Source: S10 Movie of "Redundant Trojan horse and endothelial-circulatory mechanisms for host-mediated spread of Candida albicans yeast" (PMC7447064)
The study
The authors inject fluorescent C. albicans into the yolk sac of zebrafish larvae at about 32 h post fertilization, image fungi and host cells in the living, anaesthetised fish, and test the roles of macrophages, neutrophils and blood flow.

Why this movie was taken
It belongs to experiments on tnfa expression with and without macrophages. The larva is Rac2-D57N/Tg(tnfa:EGFP), infected with a yeast-locked strain. It received control liposomes, so macrophages were not ablated; they carry no marker of their own. Green reports tnfa promoter activity; red marks neutrophils, which carry Rac2-D57N and cannot leave the bloodstream normally. Diffuse red over the yolk is probably autofluorescence. Cyan is not labelled but should be the fungus. Top: green and red only; bottom: the same view with cyan and transmitted light. Confocal time-lapse starting about 32 h post infection; the printed clock runs from about 2 min to 7 h 28 min over 130 frames (about 3.5 min apart if even). Scale bar length is not stated.

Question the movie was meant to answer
Does tnfa reporter signal change over time in an infected larva with macrophages present, and if so where and in what kind of cells?

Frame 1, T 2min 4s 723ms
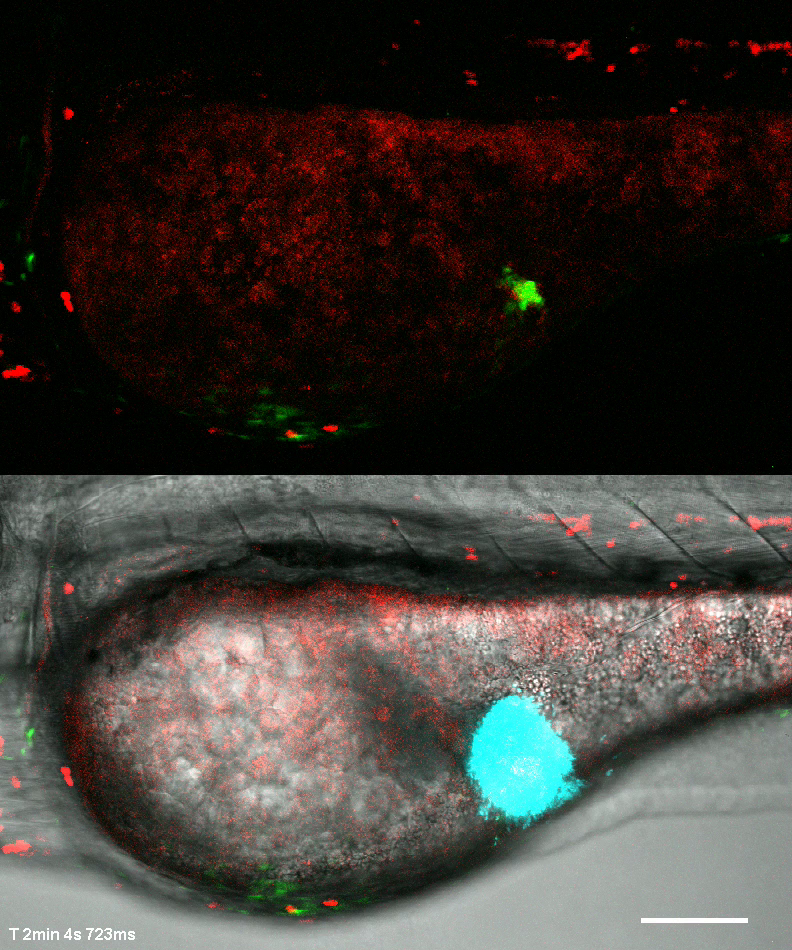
This is a zebrafish larva with a Candida infection in its yolk, the lipid store bounded by the yolk syncytial layer, with blood passing over its surface. Macrophages normally crawl to such a focus, engulf yeast and, when activated toward a pro-inflammatory state, transcribe tnfa, whose product alerts other cells and vessels. Here macrophages have been spared but are unmarked, while Rac2-D57N largely keeps neutrophils in the blood. The yeast-locked fungus cannot invade as hyphae, so any spread must rely on yeast moving or being carried. The movie asks where and in which cells the tnfa promoter is active, and whether that changes.

The infection is already established: the yeast form one dense mass where the yolk ball narrows into its extension, with only a few specks just outside it. Host cells have already responded, because an irregular, bright tnfa:EGFP cluster overlies this mass. It is mostly negative for the neutrophil marker, so these are probably macrophages, though shape alone cannot prove it. A dimmer tnfa-positive patch lies along the ventral yolk surface beside a few neutrophils, and small positive spots lie ahead of the yolk. Marked neutrophils are scattered elsewhere, with no obvious gathering at the fungus. EGFP persists, so this signal may report earlier transcription.

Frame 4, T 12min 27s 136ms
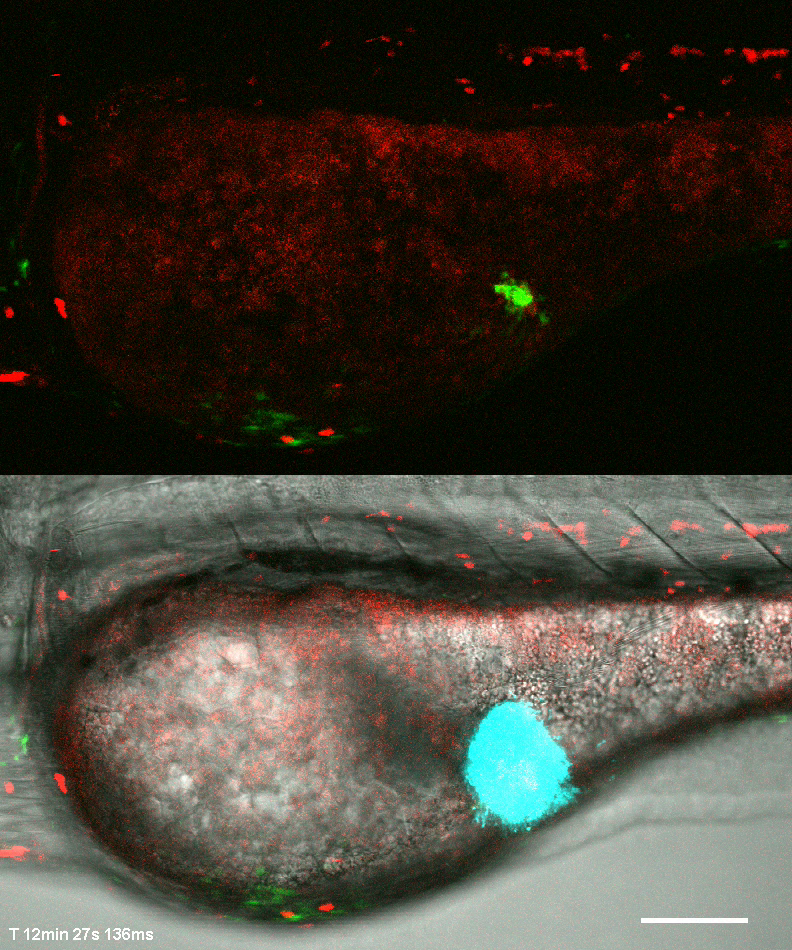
The tnfa-expressing cells at the fungus are alive and motile, but they stay at the infection. Their cluster is reshaped from one frame to the next, and by now it has stretched along the yeast mass with a small positive piece at its ventral-posterior edge. Protrusions extending and retracting, or cells shifting against each other, would explain this. Such behaviour fits macrophages holding onto a target too large to engulf, though they remain unmarked. Reporter brightness stays about the same here and in the ventral patch; ten minutes is short for new transcription to yield mature EGFP.

The neutrophils behave in two ways. One appears over the yolk in a single frame and is gone by the next, as expected for a cell carried in blood, while those beside the ventral tnfa patch hold their places, probably adhering to or lodged in vessels. None accumulates at the fungus, consistent with the Rac2 block. The yeast mass does not visibly grow or disperse.

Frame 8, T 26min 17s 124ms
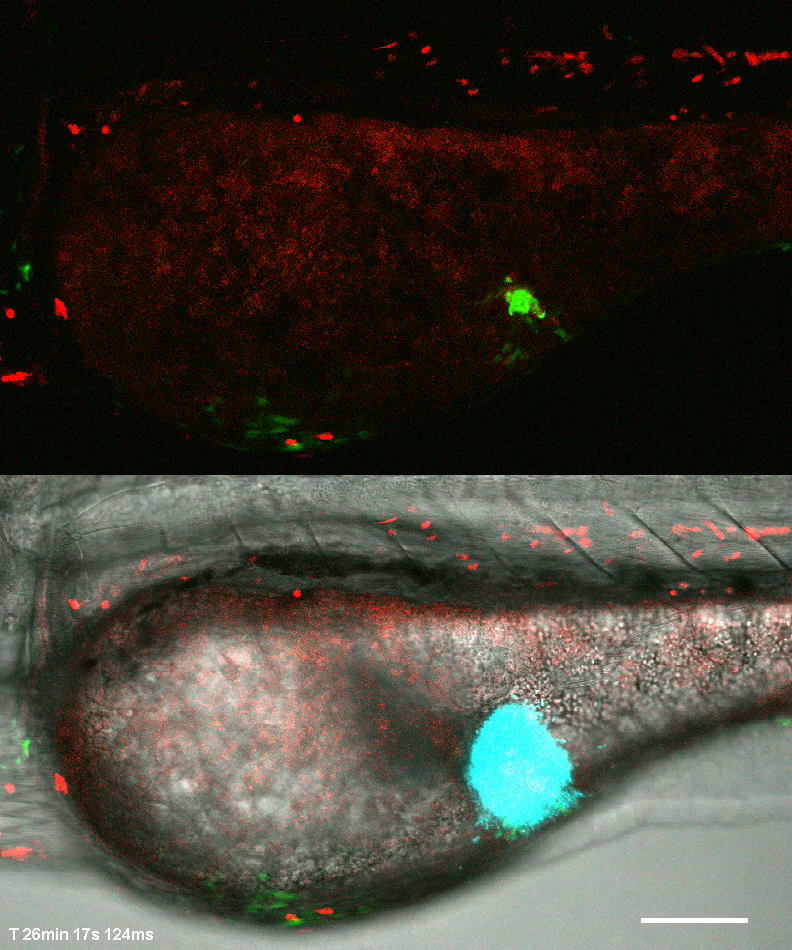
The tnfa-expressing cells are now extending along the lower border of the yeast mass while their bright core stays on it. Over successive frames the core rounds up but keeps thin processes, and dimmer reporter-positive pieces become clearer beneath it, reaching the ventral edge of the fungus. The stepwise change fits protrusions lengthening or weakly expressing cells crawling along the surface, probably macrophages patrolling a target they cannot swallow whole. Promoter activation begun earlier could also be making resident cells visible, as could a small shift in depth, so this is not yet clear evidence of rising tnfa expression. The ventral yolk patch keeps much the same brightness.

Blood-borne neutrophils can pass close to the infection without staying: at about 19 min three lie over the yolk, one beside the yeast mass, and by the next frame all are gone. Those near the ventral patch remain in place. The yeast mass keeps its size and outline.

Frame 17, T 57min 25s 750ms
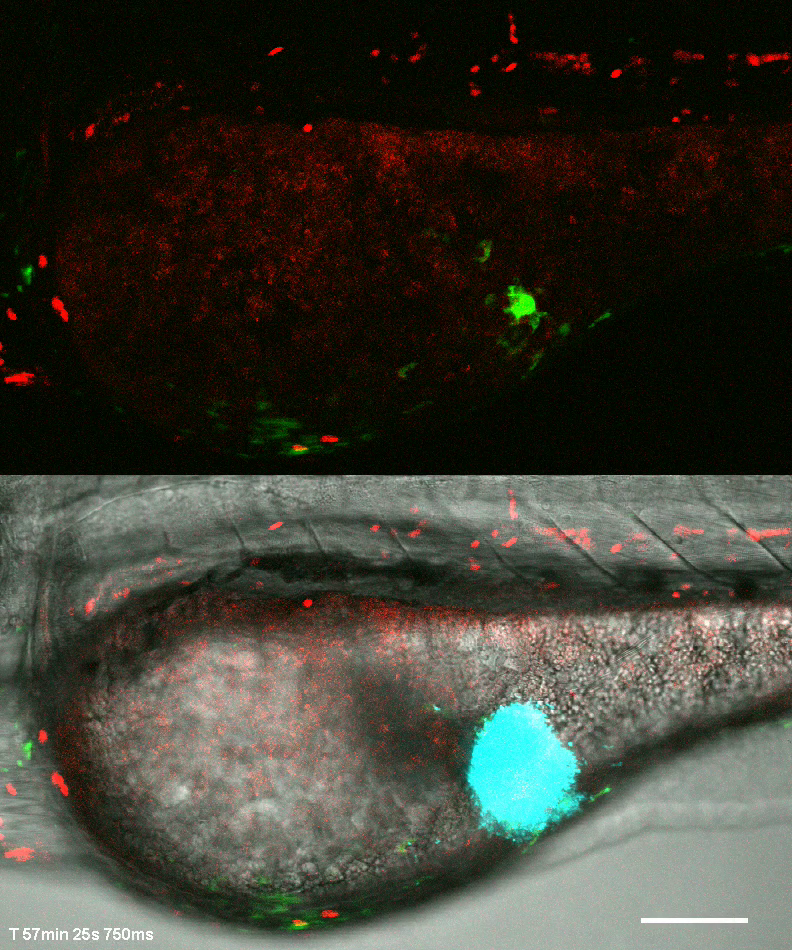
The tnfa-expressing cells are now distributed around the infection rather than only along its lower border. From about 37 to 43 min, separate reporter-positive cells become visible dorsal and anterior to the yeast mass, on the yolk anterior-ventral to it, and as an elongated cell at its posterior edge, while the bright core stays in place. Changing positions support migration of probable macrophages, although EGFP maturing in resident cells could add to the count. This is more tnfa-positive cells, not clearly stronger expression per cell.

A fungal speck lies outside the dorsal-anterior edge from about 47 min and coincides with a dim tnfa-positive cell. A phagocyte may be carrying yeast away, but overlap in depth cannot be excluded. The yeast mass has begun to enlarge, its outline covering about a tenth more area than at 26 min; budding would explain this, though a shift in depth could contribute.

Neutrophils line up on the yolk toward the fungus at about 30 and 37 min, as if slowed along a vessel, yet all have gone by 43 min. One neutrophil still overlaps the ventral tnfa patch, as at the start; it may express the reporter or simply lie over a positive cell.

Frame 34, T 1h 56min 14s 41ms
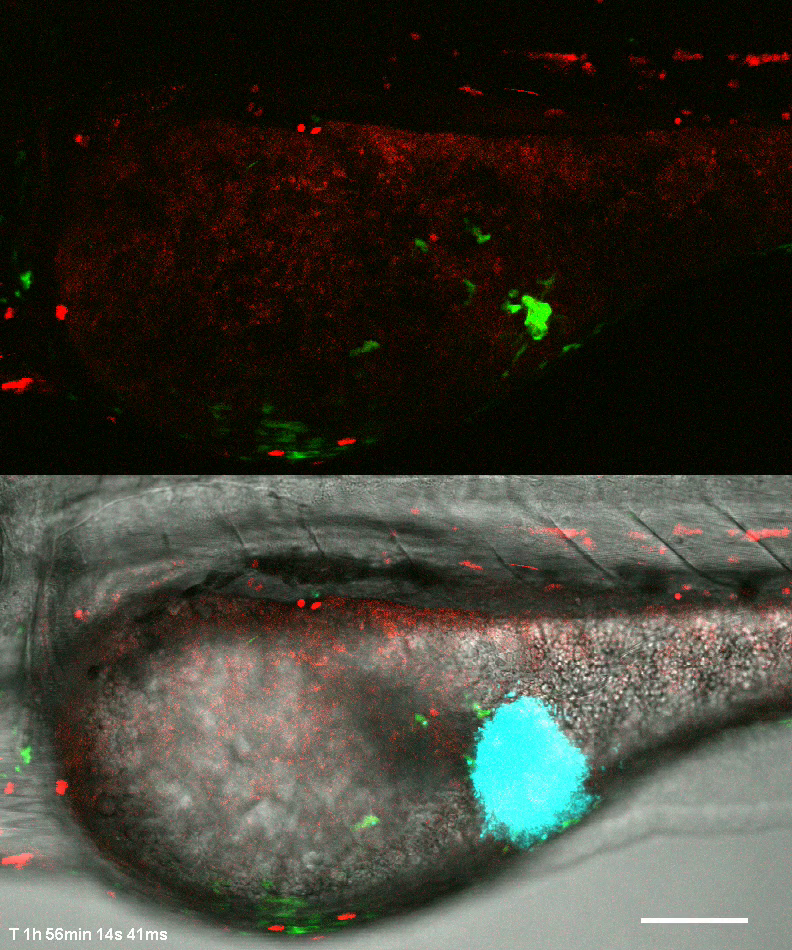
A tnfa-expressing cell now appears to carry yeast away from the infection. From the dorsal-anterior edge of the fungal mass, a reporter-positive cell advances across the yolk, reaches its dorsal margin by about 1 h 35 min and passes beyond it by about 1 h 52 min, and a fungal speck overlaps it at several positions. Shared movement makes chance overlap in depth less likely and favours a phagocyte, probably a macrophage, holding yeast it has engulfed. A second speck shifts over the anterior yolk with little or no reporter signal. Since yeast-locked Candida cannot crawl, a tnfa-low host cell may be moving it.

Traffic of tnfa-positive cells runs both ways: one moves well dorsal of the mass by 1 h 42 min and is back at its edge by 1 h 52 min, while others stay around the mass or anterior to it. Some, including the anterior-ventral one, now look brighter, suggesting reporter accumulation, though depth could contribute. The bright core becomes more lobed but remains on the fungus, whose outline keeps enlarging, by roughly another tenth since 57 min.

In the ventral patch the neutrophil and reporter signals have separated, so their earlier overlap was probably superposition. Neutrophils still do not accumulate at the fungus, although one lies anterior to it in the last minutes.

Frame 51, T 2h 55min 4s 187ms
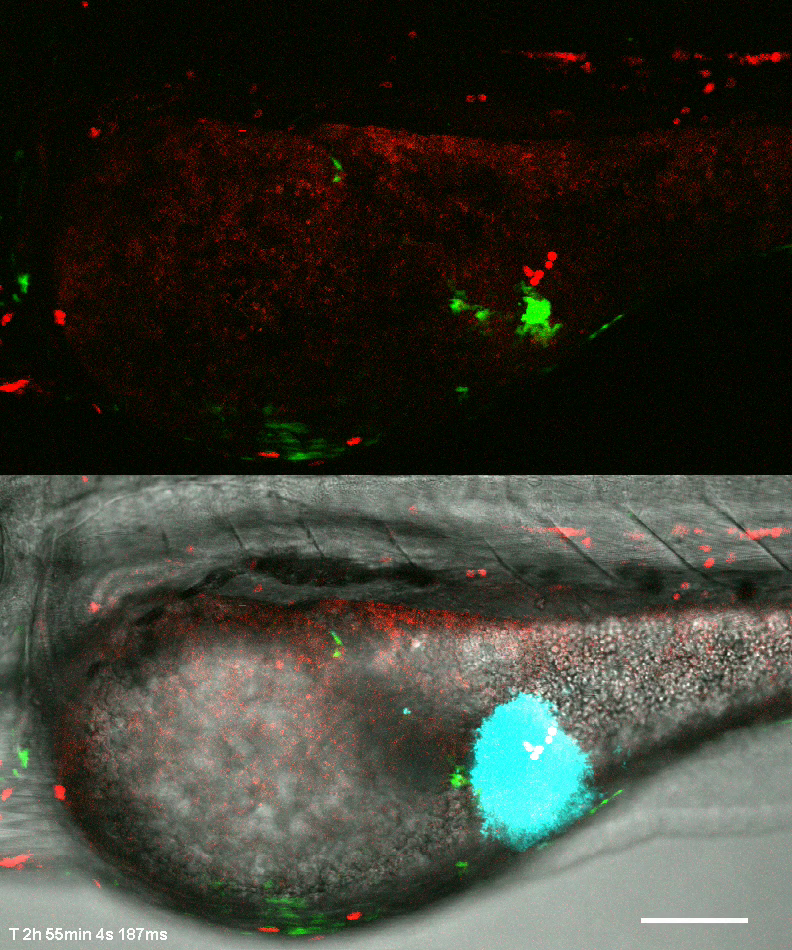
Neutrophils are now being held at the infection, so the earlier pattern of passing without accumulating no longer applies. Several appear over the dorsal part of the yeast mass by 2 h 6 min, beside the tnfa-positive core, and remain through 2 h 55 min while others come and go. They stay rounded, form a short file that becomes a loose cluster, and show no clear tnfa reporter. With Rac2-D57N limiting migration, they are probably trapped or adhering in a local vessel rather than attacking yeast, though overlap in depth hides whether they touch the fungus.

Tnfa-positive cells, probably macrophages, move both ways. The anterior-ventral one approaches the mass and merges with the group at its anterior edge around 2 h 34–44 min, whereas another leaves posteriorly and stretches along the ventral border of the yolk extension. From 2 h 30 min a positive cell comes back over the dorsal yolk margin where the yeast carrier had left; yeast signal overlaps it by 2 h 51 min, so it may be the same cell. The core persists, and the ventral patch barely changes.

Yeast also travels without visible reporter. A speck leaves the dorsal tip of the mass and nears the dorsal yolk margin by 2 h 13 min, and the one anterior to the mass lacks reporter by 2 h 48 min. Since this yeast cannot crawl, tnfa-low host cells may carry them.

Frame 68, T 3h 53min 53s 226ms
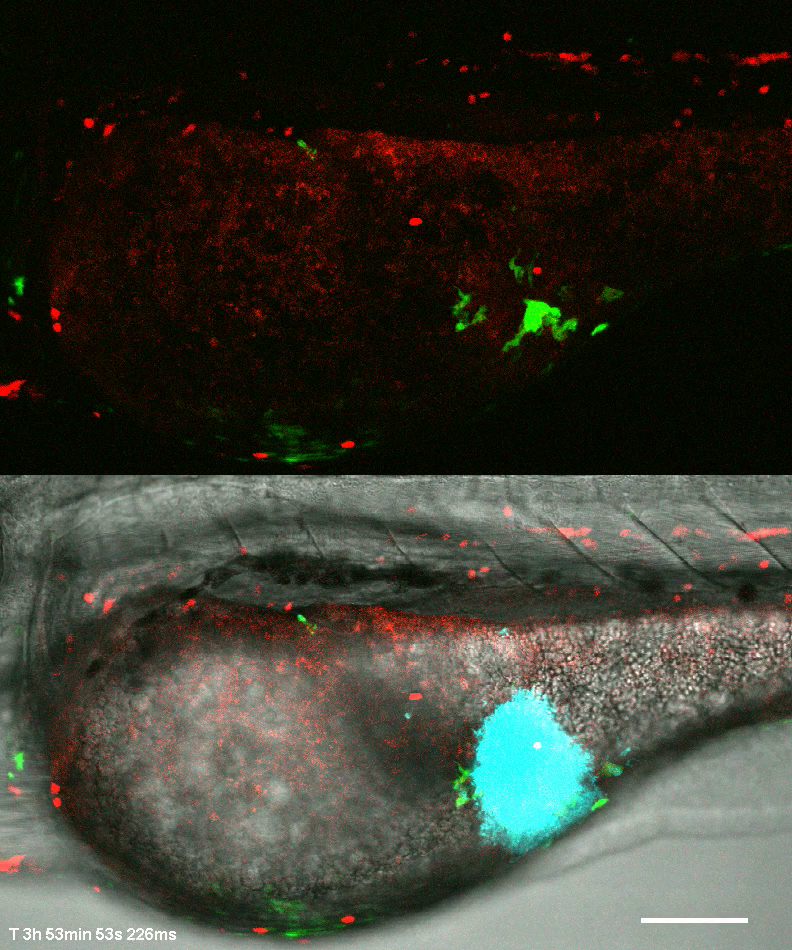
The infection's tnfa-positive population is becoming more spread out around the yeast, while the neutrophil hold-up proves temporary. The neutrophil cluster is gone by 3 h 5 min, so retention lasted about an hour; a brief slowing or blockage of local flow, or weak adhesion, would explain it. Only single neutrophils appear over the mass afterwards, without clear reporter, one of them settling at the same dorsal site from about 3 h 40 min.

The anterior-ventral tnfa-positive cell lengthens and moves along the yolk margin toward the fungus, probably joining the ventral group by about 3 h 22 min. A separate positive cell becomes visible dorsal to the core from 3 h 15 min and persists, and a dim one appears posteriorly from about 3 h 40 min. They could be arriving macrophages or residents newly filled with EGFP. The compact core becomes branched, suggesting protrusion or cells separating, but stays on the fungus.

Several positive cells now appear to hold yeast. Yeast signal sits within the cell on the upper yolk in repeated frames as it shifts position, is ringed by reporter in a small cell at the anterior edge around 3 h 15 min, and lies inside the dim posterior cell. This fits engulfment by macrophages. Other specks, including one moving dorsally from 3 h 39 min, show no reporter. The yeast mass enlarges only slowly, and the ventral yolk patch is stable.

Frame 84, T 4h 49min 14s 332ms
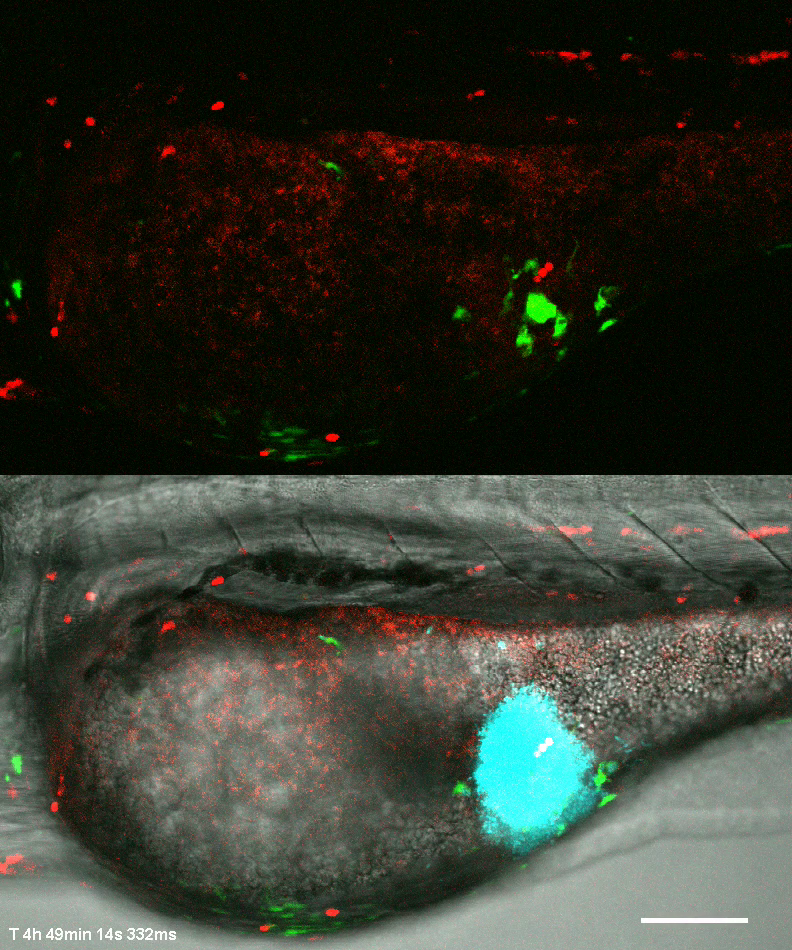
The tnfa-expressing cells are patrolling the yeast mass individually, while the bright core stays put. The anterior group separates by 4 h 4 min: one cell rounds up and stays at the anterior edge, while a branched one appears to crawl over the dorsal side and back toward the core by 4 h 49 min. The rounded cell forms a crescent of reporter around yeast signal that stays with it for about 50 minutes, as expected of a macrophage with yeast in a phagosome. The core loses its branches and rounds up, with distinct positive cells now along its ventral side. Retracted protrusions or cells detaching from a clump would explain this; both fit macrophages probing a target too large to engulf.

The dim, yeast-bearing posterior cell is joined from the direction of the mass by a brighter one at about 3 h 57 min; the two overlap, then begin to part by 4 h 49 min, leaving the dim cell as dim as before. This is contact between cells, not reporter accumulation in one of them.

Neutrophils are again held over the dorsal mass: one or two until about 4 h 28 min, none clear at 4 h 38 min, then a file of three. Recurrence at one site favours intermittent trapping in a vessel over recruitment, and they lack clear reporter.

A yeast speck without reporter reaches the dorsal yolk margin by about 4 h 4 min. The yeast mass and ventral patch change little.

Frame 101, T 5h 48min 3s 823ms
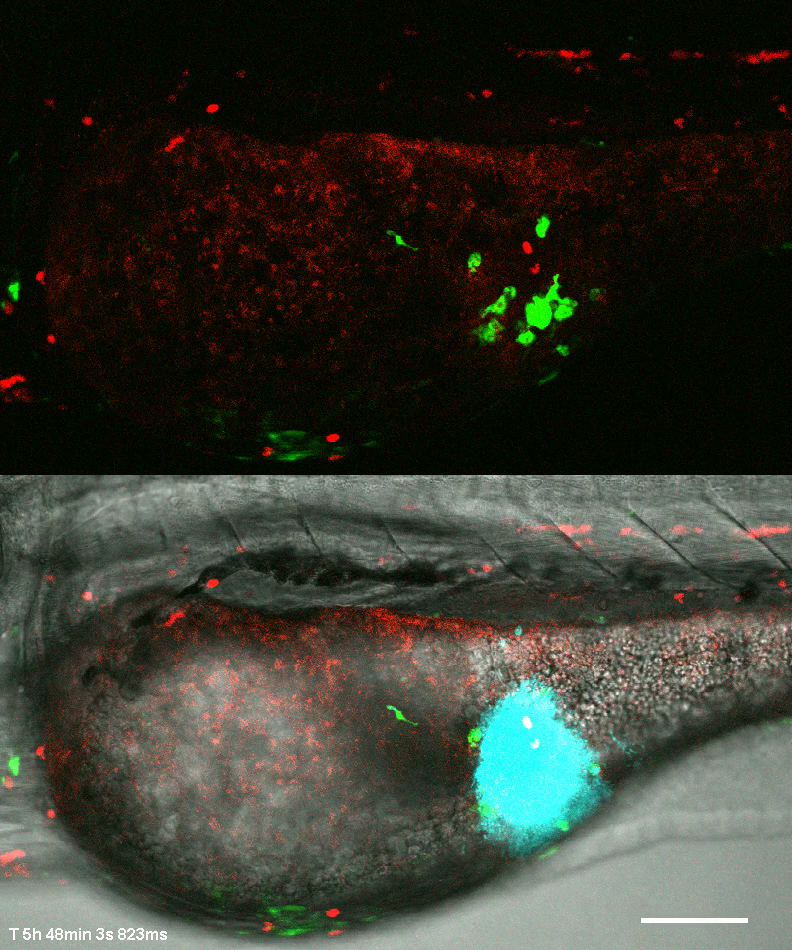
Individual tnfa-positive cells, probably macrophages, are leaving the yeast mass and turning back, as if held within range of a persistent signal. One climbs past the dorsal-posterior border onto neighbouring yolk by 5 h 20 min, then returns over the dorsal part of the mass by 5 h 48 min; a second exits dorsally and comes back to the anterior-dorsal edge. The lone cell on the upper yolk wavers until about 5 h 27 min, then moves steadily toward the fungus, trailing a thin process. This fits chemotaxis, though the cue is unseen. Yeast signal lies in this lone cell in many frames, often toward its rear, and travels with it, so a laden phagocyte is moving toward the infection, not only away. The dim posterior cell, now alone again, still holds yeast. Other posterior-edge cells regroup beside the core, which stays in place.

The reporter-positive area around the infection grows by roughly two fifths in this hour, and more cells are bright. Redistribution of expressing cells contributes, but EGFP accumulation in cells already present probably does too.

Neutrophils stall dorsally again: they gather to four or so by 5 h 10 min, clear by 5 h 20 min, and two are back by the end. One briefly shows reporter signal while touching a tnfa-positive cell, probably superposition. The yeast mass extends a little at its dorsal tip; the ventral patch changes little.

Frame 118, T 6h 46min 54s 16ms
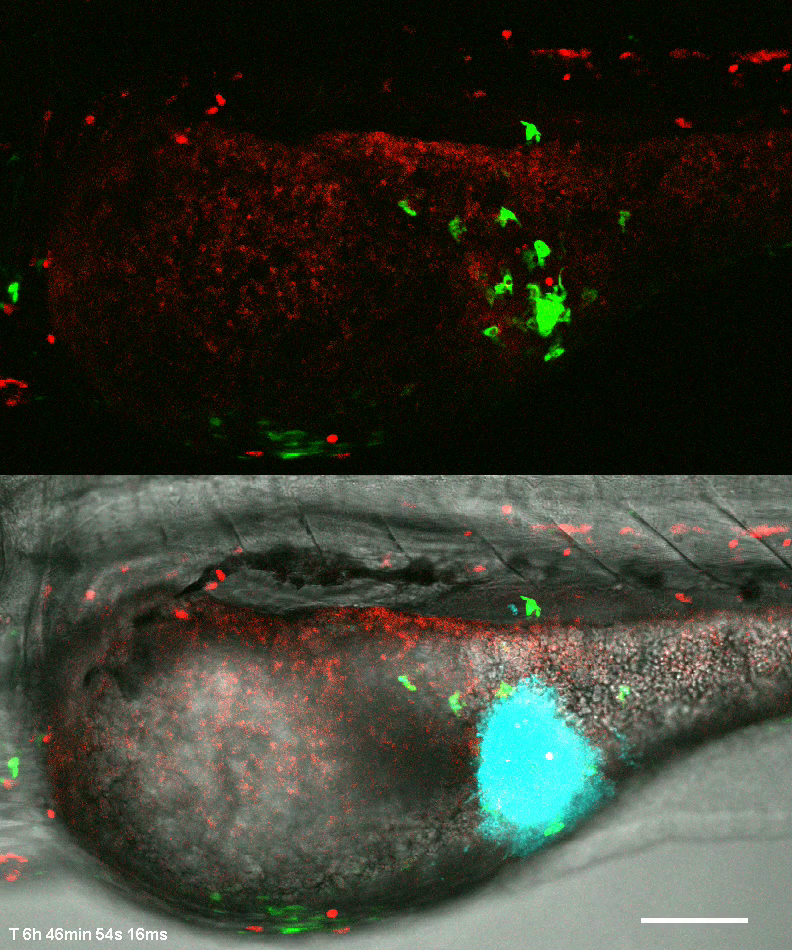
Tnfa-expressing cells, probably macrophages, are now dispersing farther from the yeast. The cell over the dorsal part of the mass stretches toward the core and touches a second cell there at about 5 h 58 min; after they part it moves steadily dorsally, crosses the yolk margin and lies in the tissue above by 6 h 46 min, while the second stays over the dorsal half of the mass. This weakens my earlier idea that such cells are held within range. A yeast speck lies beside the leaving cell beyond the yolk margin but does not clearly overlap it, so a tnfa-low carrier remains possible.

From the anterior group, a cell detaches around 6 h 15 min and moves anterior-dorsally; two positive cells are there by the end. Another, overlapping yeast signal in several frames, descends from the dorsal margin of the yolk extension, so traffic runs both ways. The lone upper-yolk cell, still with yeast, does not sustain its approach: it turns back after 5 h 58 min and returns only at the end, arguing against steady chemotaxis.

The core stays on the fungus, sending out thin processes. One to three neutrophils are over the dorsal mass, sometimes elongated as if squeezed in a vessel, and one holds its place from about 6 h 22 min. The yeast mass barely enlarges and the total reporter-positive area is level, so change here is mainly cell movement, although the immobile ventral patch brightens slightly.

